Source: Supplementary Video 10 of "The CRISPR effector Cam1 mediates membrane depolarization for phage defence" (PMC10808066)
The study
The authors put Cam1 from Nitrosococcus halophilus, a protein with a CARF domain and a transmembrane helix, into a Staphylococcus type III-A CRISPR system on a plasmid in Staphylococcus aureus, and test what it does to the cells and to phage infection.

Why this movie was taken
The cells carry Cam1 and dCas10 (Cas10 with its DNA nuclease inactivated), with spacer spc43, which targets a phage transcript made late in infection. The phage, ΦNM1γ6-GFP, makes GFP early in infection, so green reports phage gene expression in a cell. Phage was given at the lower dose, about 10^6 PFU per µl. Single field in a microfluidic plate at 37 °C, phase contrast (grey) overlaid with GFP (green), imaged every 2 min for 17 h. According to the methods: medium (BHI with calcium) for the first hour, phage for 15 min, then medium again. The printed label gives the medium and the clock runs 0 to 1020 min. No scale bar is visible; the paper does not name the regularly spaced objects.

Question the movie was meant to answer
What happens to individual cells, with and without green signal, over time after exposure to a low phage dose?

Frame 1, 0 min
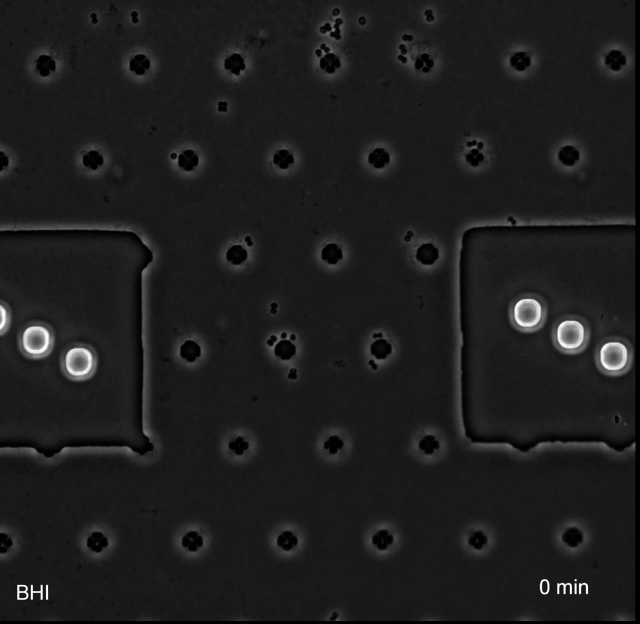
The system is a sparse population of *Staphylococcus aureus* cocci, each carrying a type III-A CRISPR complex as a sensor of phage RNA and Cam1 as its effector. From other type III systems, when the guide pairs with a matching transcript, Cas10 makes cyclic oligoadenylates, and CARF domains bind these messengers. Cam1's transmembrane helix suggests that its response acts at the cell membrane. dCas10 should still signal but cannot cut DNA, so any protection should depend largely on Cam1.

Timing matters: the phage makes GFP early, whereas spc43 recognises a late transcript. An infected cell could therefore glow before its defence is triggered, and GFP would report phage gene expression, not immunity. At a low dose only some cells should be infected at first, so the test is whether they lyse and release phage, stop growing, or recover, and whether their uninfected neighbours go on to multiply.

For now the cells are in BHI before phage arrives, and none shows GFP. Most are compact, phase-dark cocci, so they look intact; many sit as pairs and one group as a tetrad, as expected when daughters stay attached after division. Some lie against the regularly spaced objects, probably supports or traps of the chamber. Growth cannot be judged from one frame.

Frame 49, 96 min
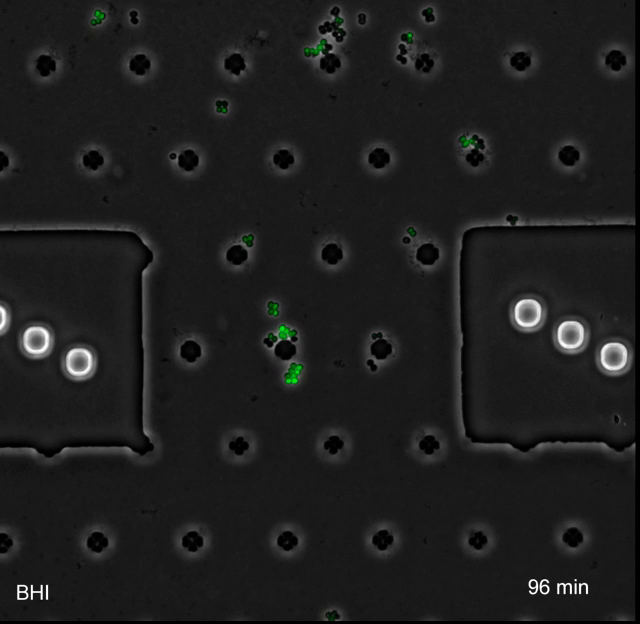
Phage genomes are now being expressed in many of the cocci. The cells first grew in plain BHI, though unevenly: the three-lobed group below the central support had four cells by about 16 min and eight by about 72 min, several other pairs became tetrads, and a few cells barely divided. Phage flowed from 60 to 74 min. GFP was still absent at 80 min, first shows at 82 min in the two fastest-growing groups and is clear in most by 96 min, so as little as 20 to 25 minutes covers adsorption, DNA injection, early transcription, translation and GFP maturation.

Most groups now contain some signal, so even this low dose reached more cells than I expected. Brightness varies and some cells stay dark, perhaps reflecting when or how many phages entered. The fast-growing cluster is among the brightest and some poorly dividing cells are dark, which hints that host activity matters, since the phage borrows its ribosomes.

The glowing cells remain intact. Whether the late spc43 target has been transcribed, and Cam1 activated, cannot be read from GFP.

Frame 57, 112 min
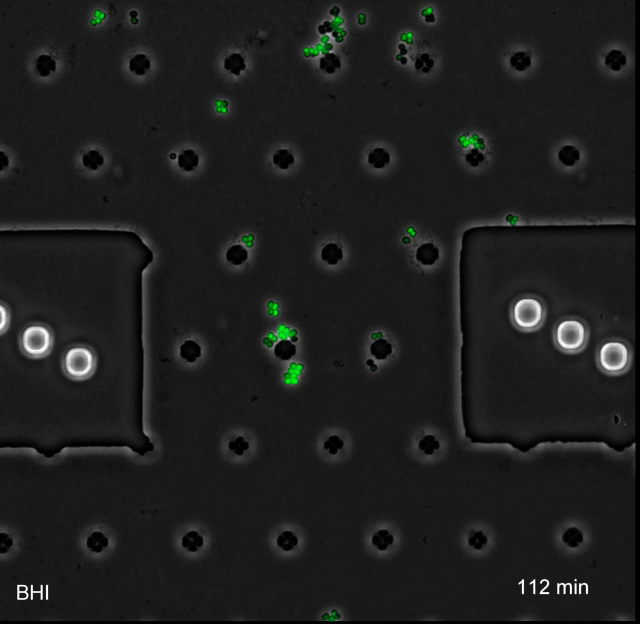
Phage gene expression is still building inside the infected cells, and it now reaches cells that were dark or barely lit. GFP rises steadily, clearest in the clusters around the central support and in the upper right group. A lone pair near the top and the small group above the chamber wall have also switched on. No cell has burst, so these latecomers are better explained by first-wave phages that adsorbed later or are expressed more slowly than by a second round of infection. Because some poorly dividing cells now glow too, my link to host activity holds at most for timing.

The glowing tetrads and the large cluster show no clear gain in cells over 16 minutes, less than one division time for fast-growing *S. aureus*. Growth may be slowing through phage takeover or early Cam1 action, but several dark cells have not divided either. Continued GFP accumulation suggests that protein synthesis has not fully stopped, although maturation of existing GFP contributes.

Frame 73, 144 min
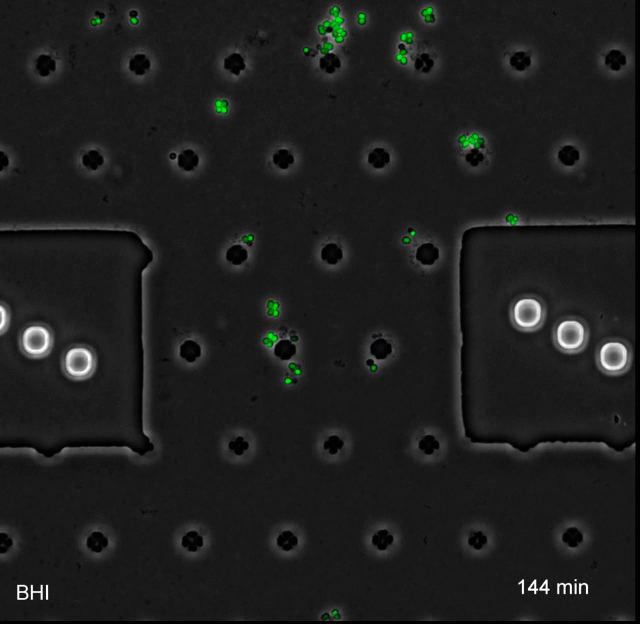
Infected cells are now dying one by one, as the first GFP losses appear around 122 min, roughly 50 to 60 minutes after phage arrived. The bright cells capping the central support go first, collapsing to pale remnants; the large cluster below then shrinks to a few glowing cells. Losing both GFP and phase density means the envelope has opened and cytoplasm has escaped. The timing fits phage lysis, by holin and endolysin in related phages, so Cam1 has probably not saved these cells. A Cam1-driven membrane lesion remains possible, especially where a cell loses GFP but still looks dark, as in the pair left of the right-hand chamber wall.

Other infected cells, including the tetrad above the central support and the upper right group, stay intact, lit and undivided, perhaps arrested or simply at an earlier stage. Previously dark cells in the top clusters also switch on, some before or within minutes of the first losses, too soon for released progeny to explain them all.

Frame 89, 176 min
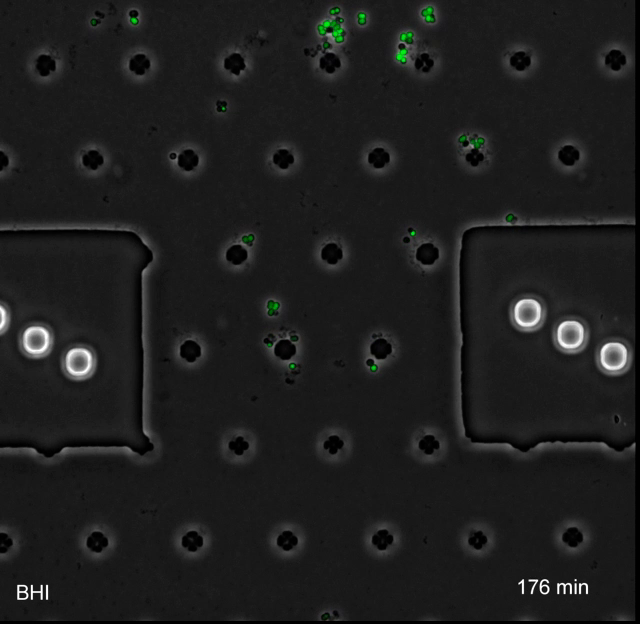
Infected cells keep dying, but not all at once: each loses its GFP abruptly while neighbours stay lit. Most of the isolated tetrad goes dark between 150 and 154 min, with one cell left faintly lit; cells left of the central support and below it follow, mostly by 170 min. The tetrad above the central support loses one of its four cells at about 160 min, and the upper right group sheds several, losing about two-thirds of its GFP. Some sisters probably shared similar infection timing, whereas the spread within and between groups fits variable adsorption and phage development.

Several of these cells leave small, dark, compact bodies rather than pale ghosts, as in the isolated tetrad and the small group near the right-hand wall, while the lost member of the tetrad above the support turns pale. GFP leakage through a damaged membrane within a largely intact wall could explain the compact form, as could incomplete lysis; acidification quenching GFP is a third possibility. My earlier preference for ordinary phage lysis is therefore less secure, though Cam1 cannot be singled out.

The large upper cluster remains mostly bright without obvious division, so many infected cells look stalled. Dark cells beside lit ones, such as the one below the support right of centre, neither clearly switch on nor divide, giving no sign yet of a second infection wave.

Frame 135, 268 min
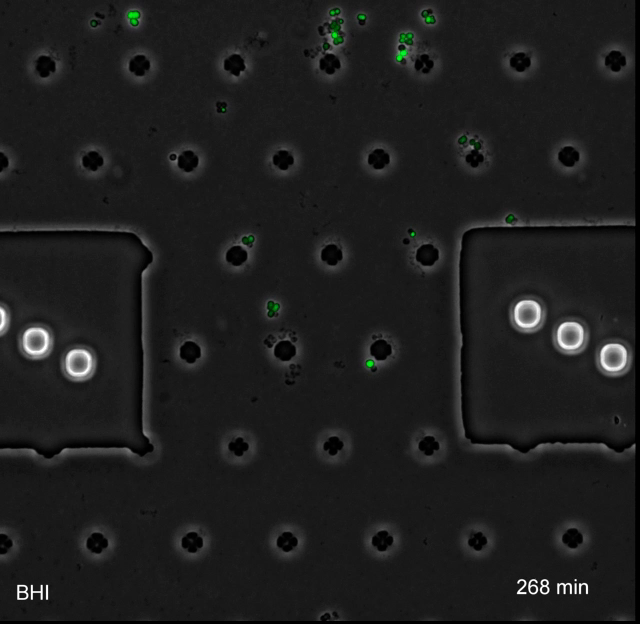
Infected cells now follow two paths, often within one group: some lose GFP abruptly, while sisters persist without dividing. In the large upper cluster, many cells go dark in steps near 210 and 222 min and mostly leave dark bodies; cells in the groups to its right go at 208 to 220 min. The tetrad above the central support has already lost one member (about 160 min), and the group up and to its left another (about 140 min), but the remaining three and two cells stay intact about two hours after the first losses, and their GFP fades slowly. Without growth to dilute GFP, this suggests that synthesis has nearly stopped, with turnover or bleaching dimming what remains. Cam1 disrupting the membrane and halting both host and phage could explain this, but stalled infection could too.

The dark cell I used as evidence against a second wave is now infected: below the support right of centre, it lights from about 182 min, just before its sister loses GFP, and then brightens strongly. Top left, a GFP-negative cell widens by about a third between 130 and 220 min, so it was growing, and then switches on near 230 min. Growth without GFP makes it likely that this cell was uninfected until late, with phage from earlier lysis the plausible source, though delayed first-wave expression remains possible.

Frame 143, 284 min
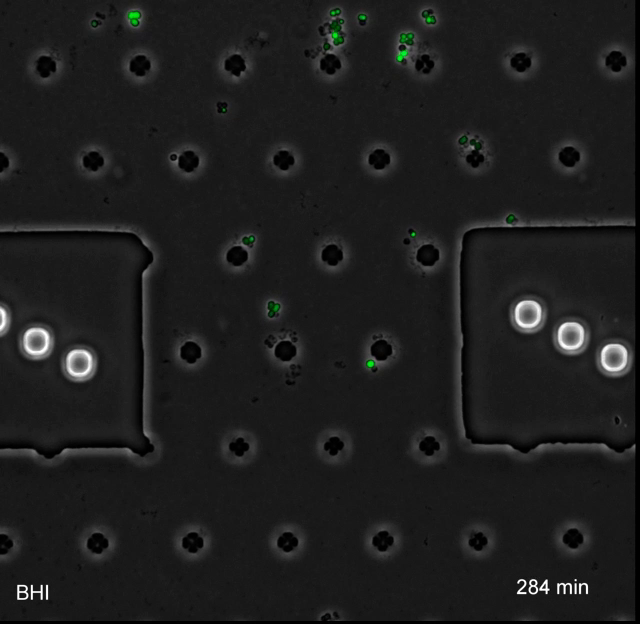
The infected population appears to be in a standstill: over these 16 minutes I see no clear new GFP loss, lysis, infection or division. The cell that lit up from about 182 min below the support right of centre is informative, because it is still bright and intact about 100 minutes later. The first cells to die lost their GFP within roughly 30 to 45 minutes of becoming visibly lit, and its own sister after about 75, so this cell's lytic programme seems blocked or badly delayed, rather than merely started late.

Retained GFP also limits what Cam1 could be doing in these survivors. Their membranes cannot be open to a protein of about 27 kDa, but a smaller lesion that passes ions could collapse the membrane potential, stopping growth and phage development while keeping GFP inside. That is a guess; host exhaustion or a failed infection would look the same. In the study's recording of cells without a phage-targeting spacer, given ten times more phage, some infected cells also stay bright and undivided for hours, so persistence alone does not point to Cam1. The few GFP-negative, phase-dark cells here are not dividing either, so no recovering population is visible yet.

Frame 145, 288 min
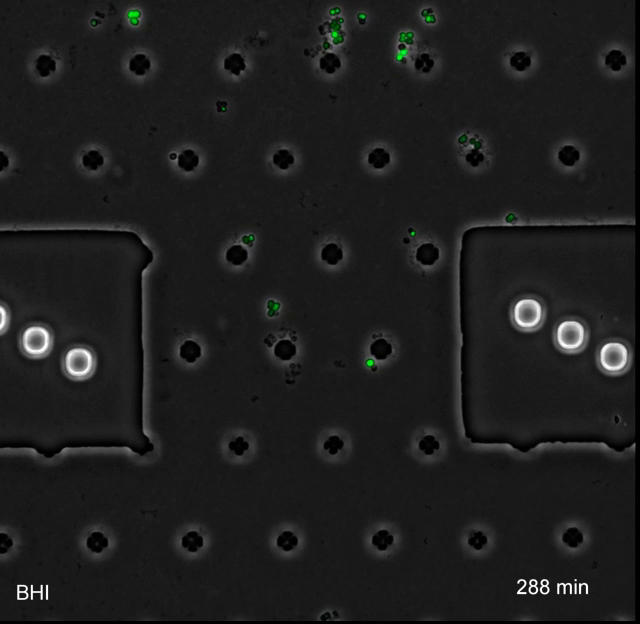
The infected cells remain in the same standstill: over these 4 minutes no cell gains or loses GFP, bursts or divides, and the bright cell below the support right of centre is still intact beside its GFP-negative sister. The interval is too short to test growth, since even fast-growing *S. aureus* needs over 20 minutes per division. It could have caught a death, because most of the earlier tetrad lost its GFP within about 4 minutes, so the absence of any loss adds slightly to the view that the wave of deaths has slowed.

With the preceding 16 minutes, the quiet period is now about 20 minutes. That fits survivors held in arrest, but does not separate Cam1 action from a stalled infection, and steady GFP shows only that the protein is retained, not that these cells are still metabolically active.

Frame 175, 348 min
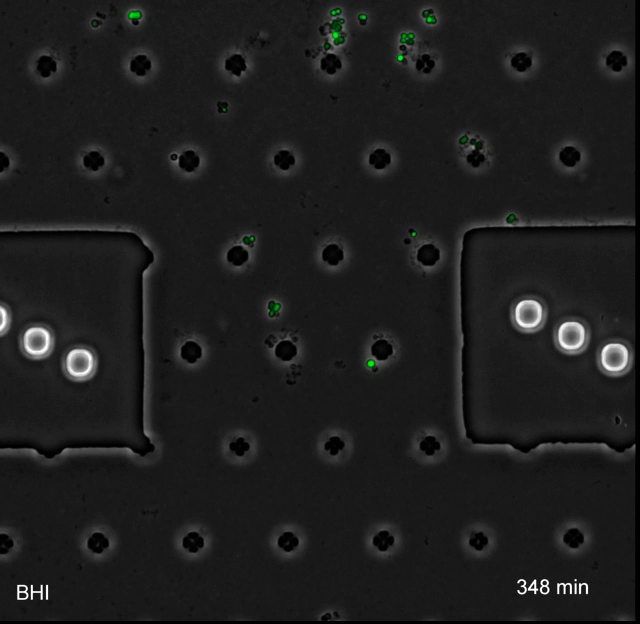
The infected population is still arrested, but it is not stable: at least two brightly lit cells lose their GFP within this hour while attached neighbours keep theirs. One, in the group left of the support in the upper right, goes dark within a few minutes, at about 291 min; the other, the lower cell of the bright top-left cluster, goes at about 323 min. The first shrinks to a paler remnant, whereas the second leaves a compact, phase-dark body, so membrane failure can end in either form. Delayed or incomplete phage lysis or Cam1 damage could do this. So the lull I described was a slowing of death, not its end.

The other survivors, including the three lit cells of the tetrad above the central support and the late-lit cell below the support right of centre, stay intact without dividing. An hour is a little more than one division at the pace of the fastest cluster before phage, so this is firmer evidence for arrest than the earlier short intervals. No dark cell clearly switches on or multiplies either, so I see neither renewed phage spread nor recovery.

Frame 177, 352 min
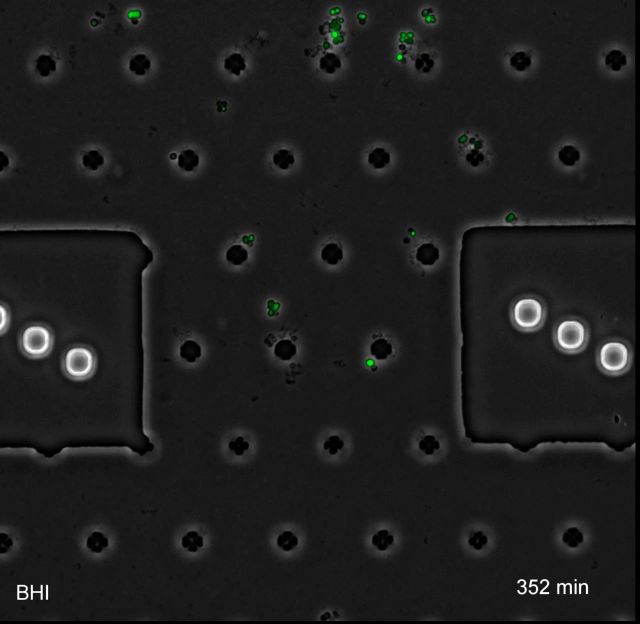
The infected survivors stay arrested: over these 4 minutes no cell clearly gains or loses GFP, bursts or divides. The late-lit cell below the support right of centre still holds its GFP about 160 minutes after it first lit up, so its envelope remains closed to protein. So short a quiet spell says little about whether deaths have stopped, since recent losses have been only a few per hour.

The cells that died early also remain informative. In the pair near the right-hand wall, the member that lost its GFP by 144 min is still a compact, phase-dark body beside its lit partner, whereas cells around the central support are pale remnants. A body that stays dense for over three hours probably kept much of its wall and contents, which fits membrane damage or incomplete lysis better than full endolysin digestion. Whether Cam1 caused that damage cannot be told here.

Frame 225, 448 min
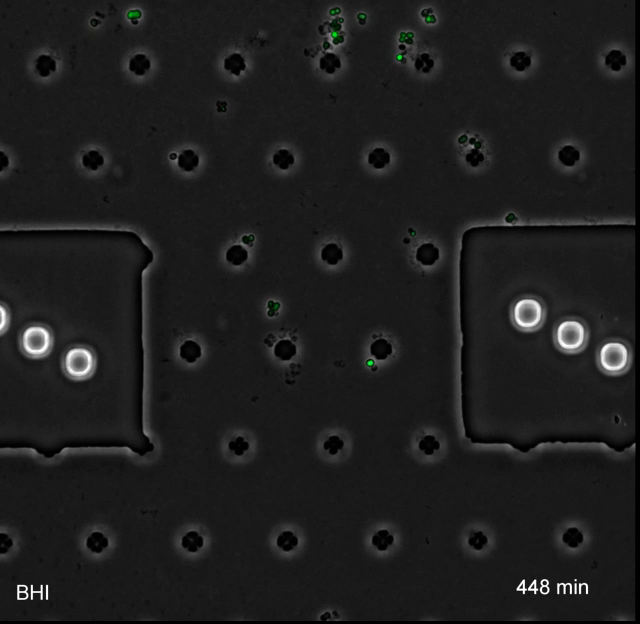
The surviving infected cells stay arrested while their GFP dims without bursting. Over 96 minutes, about two divisions at the pace seen before phage, no cell visibly divides, and the tetrad above the central support keeps its outline of three lit cells and one pale remnant. GFP falls in every group: by roughly 45% in the late-lit cell, which remains the brightest in its area, by 40 to 50% in the large upper cluster and by about 60% or more in the tetrad, the group up and to its left and the survivor near the right-hand wall.

Because well-separated cells dim together, most steeply between about 350 and 430 min, part of the fall is probably a shared imaging change, and its speed should not be read as biology. The trend still fits little or no new GFP synthesis, with bleaching or slow turnover eroding the pool, and does not require leakage.

I see no clear new abrupt loss in a single cell, so deaths have probably become rarer. No dark cell switches on or multiplies, giving no sign of renewed phage spread or recovery. Cam1-driven membrane dysfunction could hold both host and phage in check, but a failed infection in dead or exhausted cells would look similar.

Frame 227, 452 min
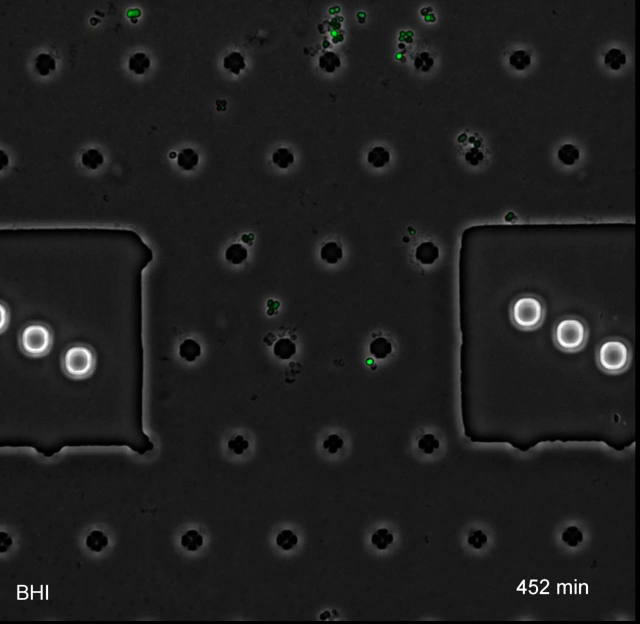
The infected survivors remain arrested: over these 4 minutes no cell clearly gains or abruptly loses GFP, bursts or divides. The late-lit cell below the support right of centre still holds its signal, as do the tetrad above the central support and the lit cells of the upper clusters. The gradual fading seen over the previous 96 minutes is too slow to register here, as expected if the existing GFP pool is eroding rather than escaping through a fresh membrane breach.

The dead cells are equally stable. The isolated tetrad that lost most of its GFP by 154 min still shows four compact, phase-dark bodies held together about five hours later, so their walls were probably never fully digested. That again favours membrane damage or incomplete lysis over complete endolysin breakdown for these cells, but it does not identify Cam1 as the cause. No regrowing survivors are visible.

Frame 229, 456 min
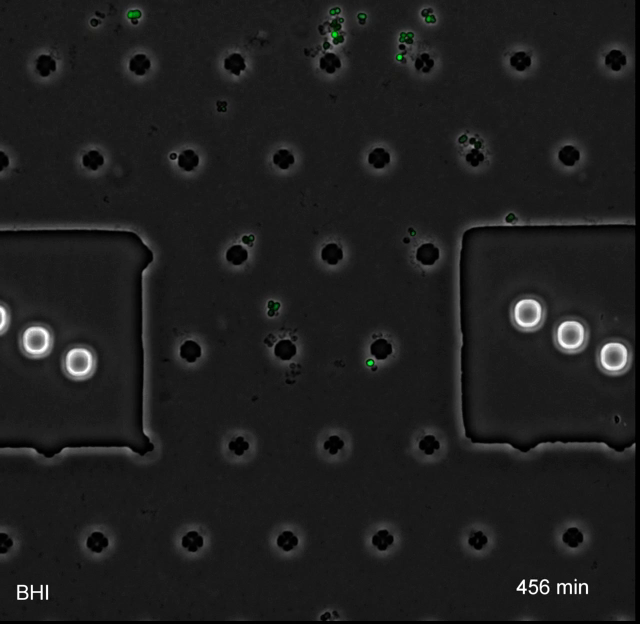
The infected survivors remain arrested: over these 4 minutes no cell clearly gains or abruptly loses GFP, bursts or divides. The late-lit cell below the support right of centre and the tetrad above the central support both keep their signal, so their envelopes still hold protein, and the compact GFP-negative bodies have not broken down further.

The interval is too short to test growth or the slow GFP fading, so it adds little to the case for arrest. The continuing lack of new infections also needs care. Cam1 may have limited phage release, but fresh medium probably carries free phage away, and few GFP-negative cells that look intact remain to be infected. Those few are not multiplying, so whatever stopped phage spread, this field does not yet show the benefit expected of a sacrificial defence, uninfected neighbours growing on.

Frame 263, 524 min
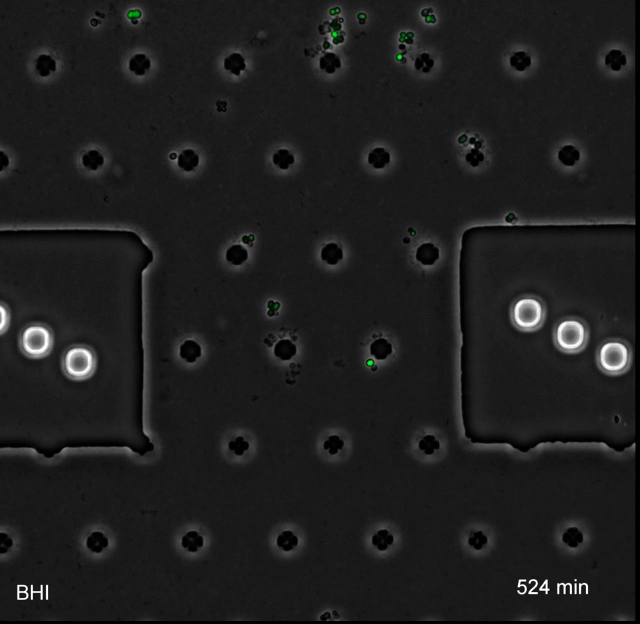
The infected survivors stay arrested, and this interval is long enough to make that meaningful. Over 68 minutes, more than one division at the pace of the fastest cluster before phage, no cell clearly divides, bursts, switches on GFP or loses it abruptly. With no clear sudden loss since about 323 min, the wave of deaths has probably run its course.

GFP also changes little. The tetrad above the central support shows slight fading in its lit cells, and the late-lit cell is still bright more than five hours after it first lit up. Its envelope therefore remains closed to protein far beyond a normal lytic cycle. Near-balance between synthesis and turnover is possible, but in non-growing cells a stable, undiluted pool is simpler. An energy-starved cell, as after Cam1-driven membrane depolarisation, would make and degrade little protein, but GFP is stable enough that this remains a guess.

The few intact-looking GFP-negative cells do not multiply, so no recovery is visible.

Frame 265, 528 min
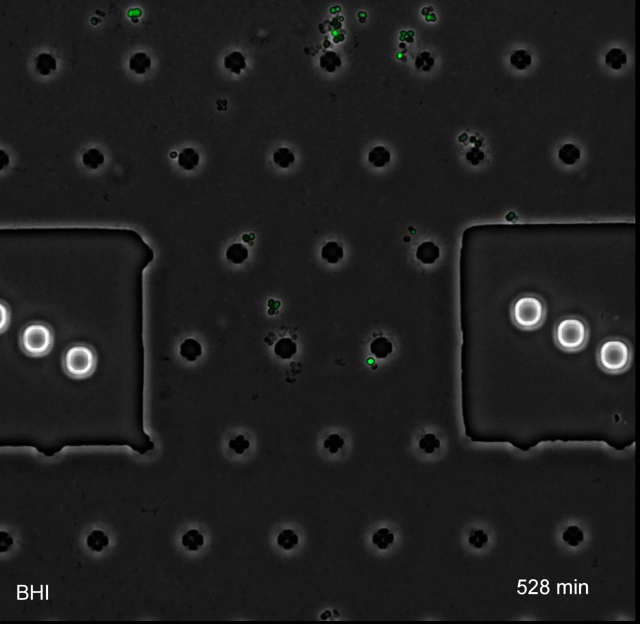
The infected survivors remain arrested: over these 4 minutes no cell clearly divides, bursts, switches on GFP or loses it. The late-lit cell below the support right of centre and the survivor near the right-hand wall keep their signal, so their envelopes still hold protein. The interval is far too short to test growth, and adds almost nothing to the case that deaths have ended.

Both of these survivors still touch a sister that lost its GFP hours ago. Their lasting difference suggests that fate is decided inside each cell, perhaps by how many phages entered, how far infection had advanced, or how strongly Cam1 was triggered. Cyclic oligoadenylate made in one intact cell would be expected to stay there, but a purely phage-driven outcome would also be cell by cell, so this does not single out Cam1.

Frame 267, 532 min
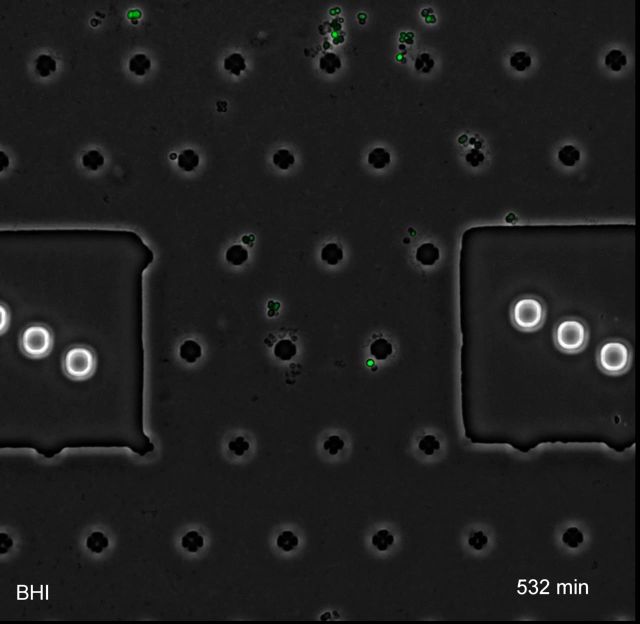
The infected survivors remain arrested: over these 4 minutes no cell clearly divides, bursts, switches on GFP or loses it, and the compact GFP-negative bodies beside them do not break down further. So short an interval cannot test growth.

The survivors still differ strongly in brightness, from the late-lit cell below the support right of centre and the top-left cluster, both bright, to the dim tetrad above the central support. This does not simply record how much phage-driven protein each cell made, because the tetrad's brightest survivor was almost as bright at its peak, near 130 min, as the late-lit cell was near 270 min. About 260 minutes past its peak the tetrad cell kept only some 40% of its signal, whereas the late-lit cell now keeps about three-quarters. Survivors therefore differ in how well they retain GFP, perhaps through slow leakage or protein turnover; a shared imaging drift may blur the comparison. Both expressed phage genes strongly before stalling, rather than blocking infection at entry. That would fit a defence triggered only by a late transcript, but a stalled infection would too, and Cam1 activity is not reported here.

